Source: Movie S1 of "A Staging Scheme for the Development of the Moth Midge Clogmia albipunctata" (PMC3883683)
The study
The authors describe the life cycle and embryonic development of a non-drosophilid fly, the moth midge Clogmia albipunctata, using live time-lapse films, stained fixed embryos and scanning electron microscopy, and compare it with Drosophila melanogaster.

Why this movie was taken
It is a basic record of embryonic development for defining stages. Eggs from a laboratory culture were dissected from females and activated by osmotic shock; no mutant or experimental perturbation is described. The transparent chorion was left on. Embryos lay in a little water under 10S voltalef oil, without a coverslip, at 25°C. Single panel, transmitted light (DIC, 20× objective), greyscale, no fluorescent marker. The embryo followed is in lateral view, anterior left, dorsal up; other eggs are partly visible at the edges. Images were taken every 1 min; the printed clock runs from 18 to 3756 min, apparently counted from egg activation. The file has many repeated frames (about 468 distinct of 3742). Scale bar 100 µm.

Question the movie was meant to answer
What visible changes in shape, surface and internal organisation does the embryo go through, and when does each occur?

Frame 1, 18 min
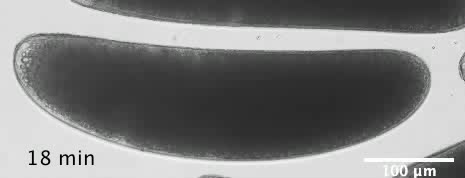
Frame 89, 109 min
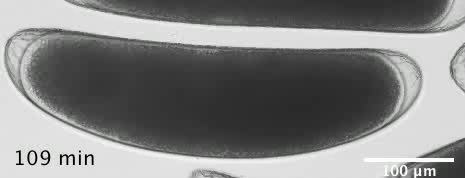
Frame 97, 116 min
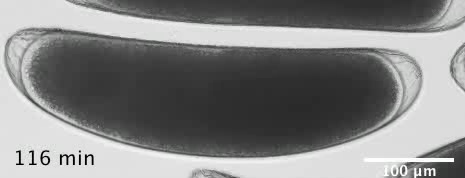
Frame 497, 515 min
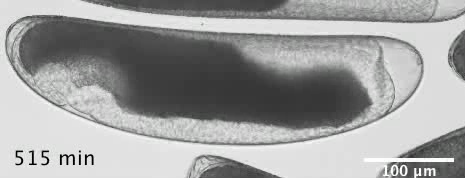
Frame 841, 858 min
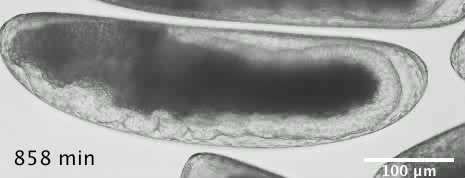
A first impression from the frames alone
The egg withdraws from the shell twice, with a rapid refill as surface bulges appear. Seen: polar spaces open by 74-109 min, with about 8% shortening, close between 214 and 228 min as rounded bulges appear, and reopen from about 380 min while the columnar blastoderm forms. Irreversible water loss cannot explain a reversal. Inference: cortical tension may rise, relax when nuclei reach the cortex, and rise again during cellularisation; volume regulation after osmotic activation is an alternative. The second withdrawal suggests two contractile states, not one artefact of activation.

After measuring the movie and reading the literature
Fly egg leaves its shell's ends twice
The moth-midge egg pulls away from both ends of its shell during early nuclear division, fills the space again when nuclei reach the surface, and pulls away again while cells form; the paper describes the first withdrawal and the refill and shows the second only in pictures.

Cause first: nothing in these films tests it. No force, myosin, pressure or medium change was recorded, and no naturally laid egg was filmed.

What is seen is firm. The egg leaves the ends of its shell, refills them, and leaves them again in 2 of 2 eggs followed from the start; the second opening is seen in 4 of 4 scorable eggs in 2 films. Refill is clear in 3 of 4, the fourth being mostly cropped. In Movie S1 the posterior end frees itself between 60 and 74 min, the anterior by 81-102 min. Shell length stays at 419-423 px, so this is not drift or scale. The gaps are each about 17 px by eye at 186 min, about 8% of length; an automatic trace gives 6.5%. The posterior gap falls from 18.5 px at 207 min to 2.5 px at 235 min as bulges cover the surface, then reopens from about 368-382 min to 24 px at 445 min while tall cells form. In Movie S2 the anterior gap is 18 um at 199 min, nearly none at 247 min and 13 um at 447 min.

The gaps are small: roughly 2-3% of egg volume. During the first opening the shell widened by about 1.2%, which could balance the loss at the ends, although focus also changed. In refill and the second opening width did not change, so this balance fails there. The egg may gain volume, or fluid may spread along the flanks as a 0.5-0.8 um layer. Clear spaces along the flank at 215-247 min favour the latter; tight flanks at 305-322 min, with poles still filled, speak against it, and the paper marks similar lines as furrows. Two contractions remain possible. Osmotic activation alone fits a second opening hours later poorly.

Most of this is known. The paper states that the posterior end retracts in stage 1, the anterior between C5 and C6, with refill in C10-C11. The Megaselia paper reports the same first cycle there and in Drosophila. The paper says refill is anterior first; in S2 the anterior starts first but the posterior finishes first. The second opening is visible in Figs 2 and 9, but the text passes over it and my searches found no description. In S2 it begins about 10-30 min after what I take to be the last blastoderm mitosis (inferred). Only that part merits follow-up: gap volume with membrane and fluid dyes, in laid and activated eggs, with and without myosin inhibition.

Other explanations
Probabilities are for contributing and can overlap.
1. Two active contractions with relaxation between (first reader), 0.3. For: length falls twice. Against: no force measured; the second may be passive, as cells lengthen and the surface smooths.
2. Redistribution of shell fluid between poles and flanks, 0.3. For: both gaps hold about 70,000-110,000 um3, equal to a 0.5-0.8 um layer over the egg (rough geometry); clear lens-shaped spaces lie along the flank at 215, 225 and 247 min in S2. Against: flanks look tight at 305-322 min while the poles are still filled; the paper marks similar lines as metaphase furrows; flank brightness did not separate fluid from cytoplasm.
3. Osmotic volume regulation after activation as main cause of the first opening, 0.25. For: eggs were activated by hypo-osmotic shock (Methods). Against: Drosophila eggs swell at activation (PMC8331238), opening starts only after 60 min, and a second opening hours later is not explained. No laid-egg control.
4. Real volume gain at refill, 0.25. For: gaps close with unchanged shell width. Against: same data fit rival 2.
5. Focus, drift or splice artefact, below 0.03: constant shell length, repeats in a second film.
6. Handling damage, 0.03: the egg in S1 develops normally.

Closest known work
Nearest: PMC3883683, the source paper (opened): same film; first withdrawal and refill in text, second only in pictures, no mechanism. What is left as new: a description and timing of the second opening. PMC3883658, Megaselia staging (opened at passages): posterior space closing at stage 3, anterior space from about 1:13 to 1:38, and the like in Drosophila; same first cycle, no second in the passages read. PMC1794437, Drosophila blastoderm dynamics (opened at passages): nuclei move inward at stage 5 and the nuclear cloud shortens; this is nuclear elongation, not a fluid gap. PMC4958320 (opened at passages): cellularisation actomyosin is under tension; plausibility only. PMC8331238 (opened at passages): swelling at Drosophila activation. PMC13446688 (opened at passages): Clogmia filmed from about NC11 to gastrulation; no polar spaces mentioned in passages read. PMC10645513 (abstract only): cortical contractions drive flow in early Drosophila.

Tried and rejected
Automatic gap tracing follows a smooth edge well in S2 (187-207 and 377-457 min) but gives false gaps of 7-24 px among bulging cells at 212-223 and 277-357 min; these were checked by eye instead. The S1 anterior trace is noisy and gives false gaps at 240-365 min, also at the posterior pole. The 387 min value of the S2 volume estimate has an edge outlier. S2 shell widths jumped by up to 30 px between edges and were not used. Flank brightness did not separate crevices from cytoplasm. Frame-difference peaks in S2 include splices and are only a weak guide to mitosis.

